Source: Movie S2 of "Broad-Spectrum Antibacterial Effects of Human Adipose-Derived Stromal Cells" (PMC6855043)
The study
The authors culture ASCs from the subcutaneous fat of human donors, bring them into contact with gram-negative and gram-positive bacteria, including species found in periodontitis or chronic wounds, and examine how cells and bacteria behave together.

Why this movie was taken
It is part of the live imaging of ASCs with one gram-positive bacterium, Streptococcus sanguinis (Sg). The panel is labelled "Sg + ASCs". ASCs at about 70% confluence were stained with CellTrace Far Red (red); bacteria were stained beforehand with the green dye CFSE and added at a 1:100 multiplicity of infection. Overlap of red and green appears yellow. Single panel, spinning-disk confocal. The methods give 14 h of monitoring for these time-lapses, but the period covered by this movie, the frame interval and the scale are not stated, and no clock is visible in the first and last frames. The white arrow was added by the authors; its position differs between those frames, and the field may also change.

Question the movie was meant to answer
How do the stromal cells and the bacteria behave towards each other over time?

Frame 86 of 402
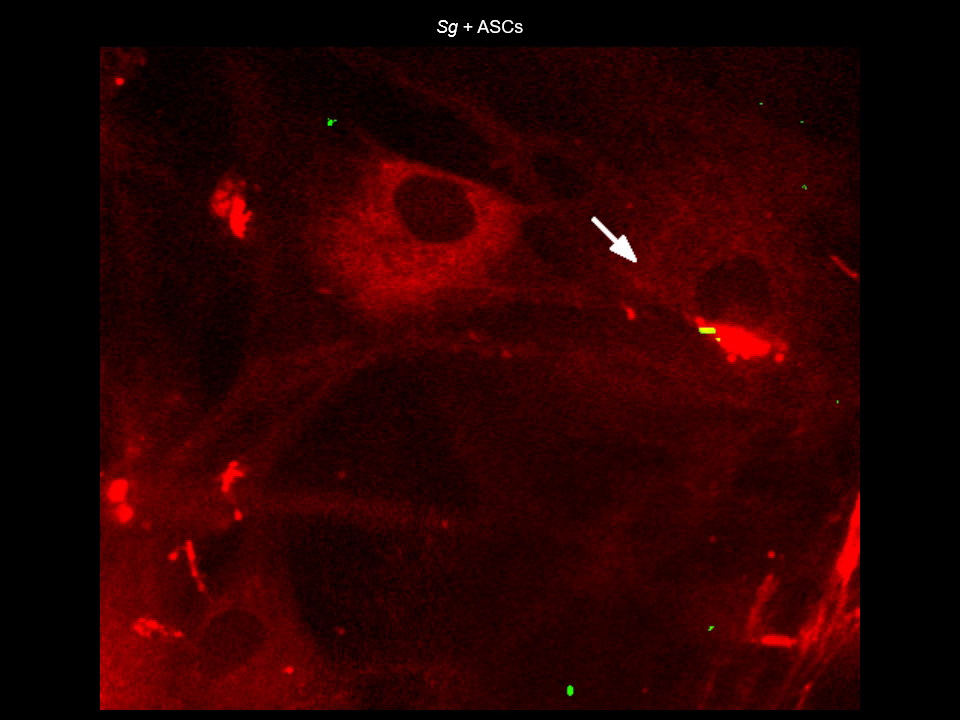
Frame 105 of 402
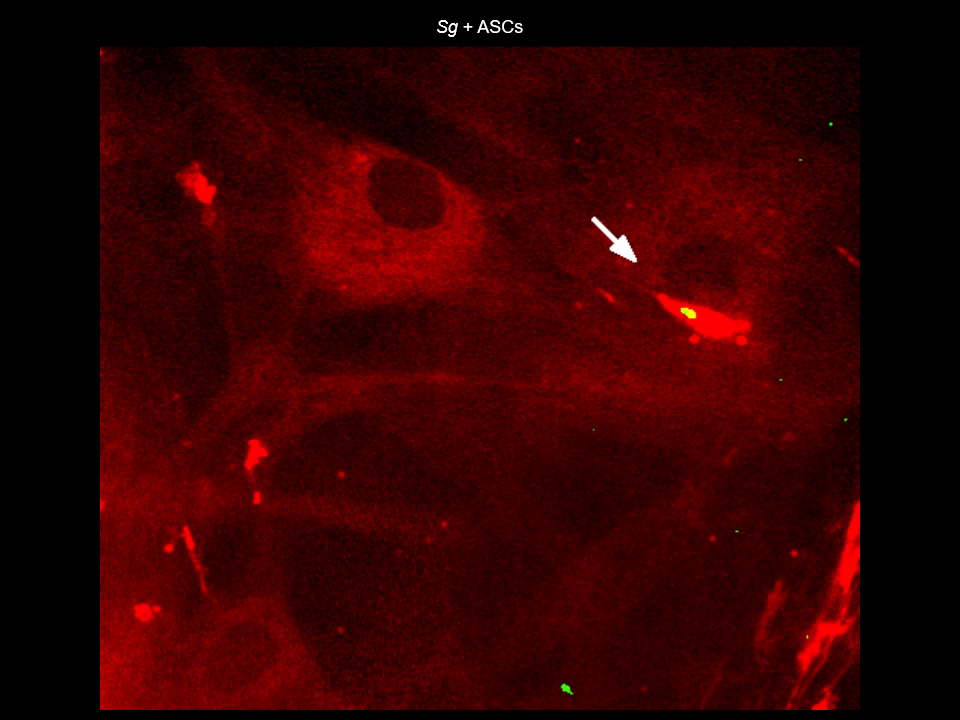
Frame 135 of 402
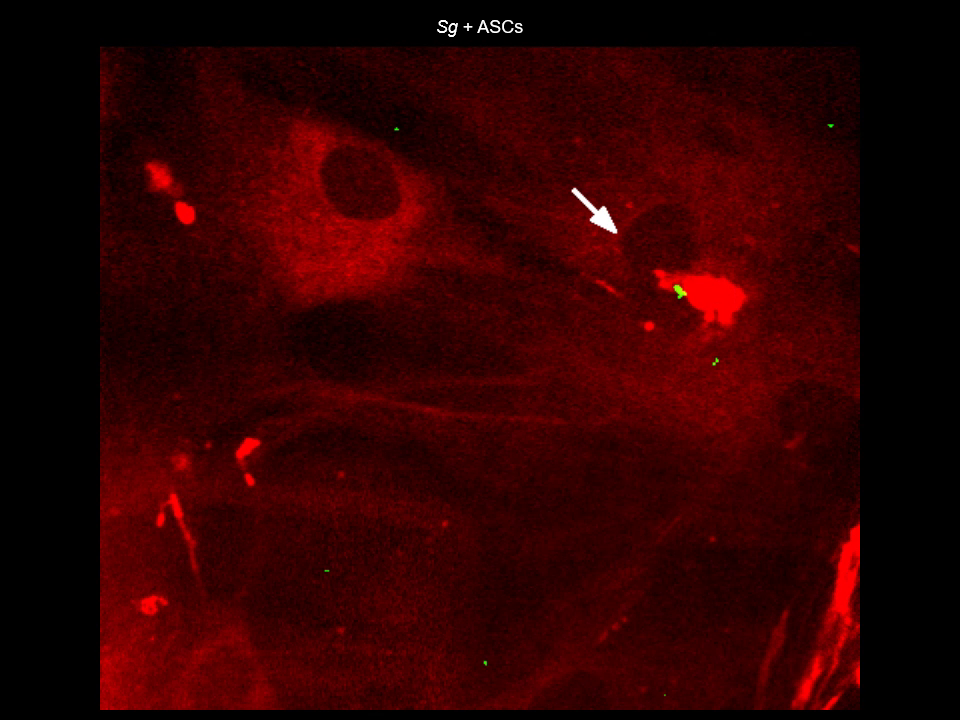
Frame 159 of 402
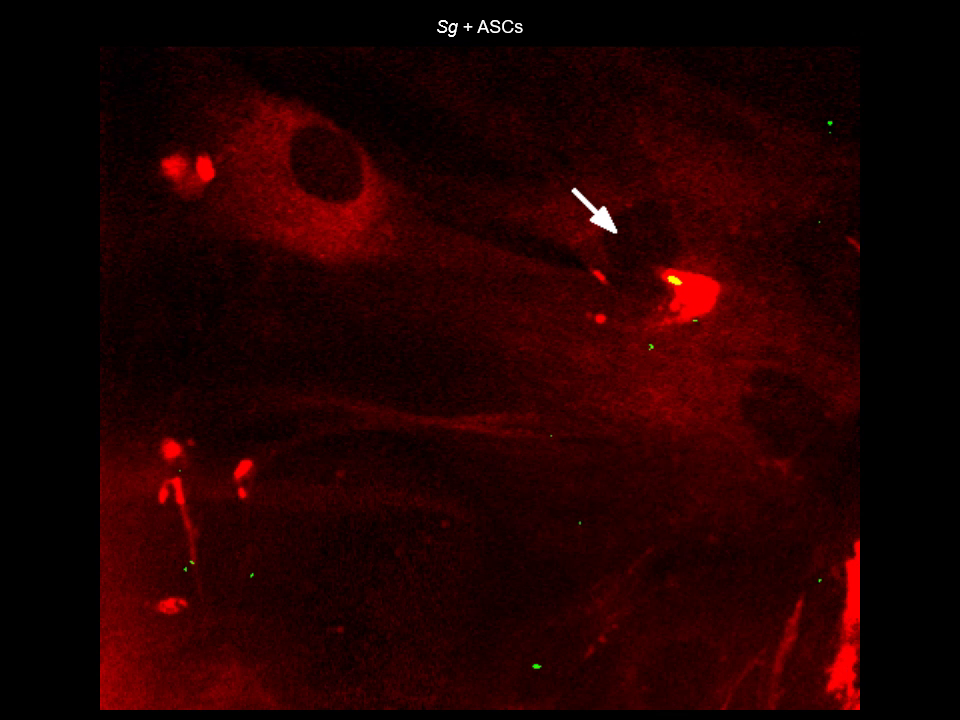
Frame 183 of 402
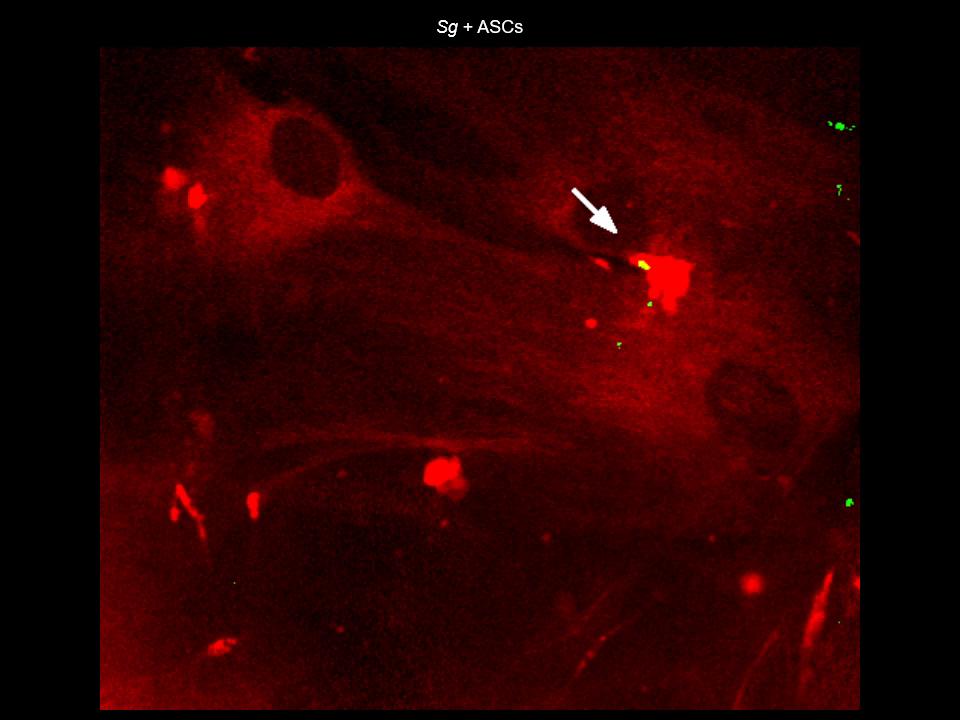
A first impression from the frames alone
A pseudopod-like tip passes a streptococcus, then retracts with the bacterium retained to the end. Seen: the mass ends behind the bacterium at 79, a narrow tip lies beyond it at 86 to 124, and the tip has shortened by 135. Mixed CFSE and CellTrace signal then travels with the mass to 395. Known: stromal cells are not professional phagocytes but can take up bacteria. Inference: this fits engulfment with vesicle-rich cytoplasm at the site. A fold above or below a surface-bound bacterium would look the same in one plane.

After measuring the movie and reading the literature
Stromal cell tip passes, keeps a bacterium
Once in this film, a bright part of a human fat-derived stromal cell lengthened past a streptococcus, shortened again and carried it to the end; the film cannot show whether the bacterium was swallowed or only held, nor whether the tip was a response to it.

Whether this bacterium was swallowed, and whether the tip responded to it, cannot be settled here: there is no z-stack, outside-only stain, actin block or bacteria-free stromal cell film for this field. The one test of specificity available went against a bacterium-driven tip. Other bright masses in the same film, with no bacterium kept, lengthen and shorten by 7-21 px; the arrowed one does so by 14 px.

What is seen is one event. The film holds 66 distinct images. The gap between the streptococcus and a dye-rich mass at the cell margin closes until the saturated edge is 10 px short at frame 82. The edge then lies beyond the bacterium, by up to 42 px at frame 119, and falls to 13 px by 161. The edge moves back 36 px while the bacterium moves 15 px, so field drift is excluded. Of eight contact tracks on bright masses, this one alone persists, through 52 of 52 images to the end; the rest last three images or fewer. Its place on the mass hardly changes while the mass travels 155 px.

Several measurements weaken the simple story. At 88-100 a second green piece was tracked; from the main piece the tip starts only about 10 px ahead. Dim red was already beyond the bacterium at 76-82, and another mass also brightened, so part of the apparent jump is focus or display. Red under the bacterium falls to 155 at frame 137, as if it sat in a notch or on the surface, before rising again. It then stays at the rim. Another small green spot seems to travel with the cell too, so being carried does not require engulfment. I give lasting retention 0.9, internalisation 0.5 and a bacterium-triggered tip 0.25.

The authors arrowed this event as pseudopod formation and said the films suggest capture and internalisation. Their LAMP-1 images and z-stacks and cytochalasin-sensitive acid-dye signal, read from the text, support phagocytosis in other, population-level samples. Figure 5a is cut off in the supplied image. Movie S1 gave no second example.

Adipose stromal cells engulfing bacteria are known from electron microscopy, and capture by retracting filopodia is known for Shigella in epithelial cells. What remains new is only the measured order of events for a single bacterium. The observation stands, the engulfment reading is partly supported, and interest is low.

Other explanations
1. Surface-bound bacterium carried on or under a fold (0.45). For: single plane, rim position, drop in red at 131-137; a small green spot away from the mass also seems to travel with the cell (offset about (-60,70) px over 250-397, nearest-neighbour linking). Against: red around it is mostly saturated after 143 (ring fraction 0.65-1.0), though a fold gives that too.
2. Ordinary shape change of the mass, unrelated to the bacterium, which merely adhered (0.6 as the cause of the tip; compatible with either compartment). For: other masses without a retained bacterium change length as much. Against: only this one has its tip pass and keep a bacterium; n=1.
3. Focus or display change makes the tip (0.1 for the whole event; probably contributes at 82-88). For: green and red rise together, the right-hand mass grows from 979 to 1341 px by 94 and to 2142 by 113, and dim red was already beyond the bacterium. Against: the left masses do not follow, dim-structure sharpness is 6.6-7.2 throughout 64-161 except 6.3 at 161, and the edge shortens relative to the bacterium.
4. Chance crossing (below 0.03). Against: fixed offset over long travel. Real brief contacts look different: 7 of 8 contact tracks last 3 images or fewer, and the cluster at 319-355 changes pose and disappears.
5. Mass is debris or shed material (0.15). For: round dye-bright bodies are common. Against: it keeps changing shape and moves with the adjacent cell.

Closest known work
Nearest: PMC6855043 (opened; source): same event, arrowed as pseudopod formation, with capture and internalisation suggested. Left as new: only the measured order of events for one bacterium.
PMC8742185 (opened, passages): human adipose MSCs take up E. coli, S. aureus, C. albicans and latex; electron microscopy shows adhesion, engulfment and phagosomes. Same cell type and process; fixed cells, no streptococcus, no live tip.
PMC5398735 (opened, passages): states that Shigella is captured by pre-existing filopodia, which then retract and bring it to the epithelial cell body. Same capture-and-retract logic; different cell and bacterium, thin filopodia.
PMC5678154 (not opened, search abstract): MSCs take up M. tuberculosis through scavenger receptors.
PMC8524341 (not opened, search abstract): S. aureus adhesion to osteoblasts versus internalisation.

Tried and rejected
Repeated frames: 66 real images. Field drift: rejected by relative measure. Focus: partial contributor. Chance: rejected. Specificity of the tip: tested and came out against. Repeat of the event: 7 of 8 contact tracks in S2 are brief or part of the same event. Repeat in S1: not seen. My first mass tracker lost its target; its distances were discarded and only boxes and green positions consistent with a check kept. S1 overlap loss (211 yellow pixels at start; 41-53 at 97-145; 13 and 9 at 169 and 193; 33 and 39 at 217 and 241; 0-1 from 265 except 21 at 457) may be bleaching, focus or digestion, and different display settings prevent a comparison with S2. S2 interval is not stated; S1 clock gives roughly 9 min per image, so no speeds are given.

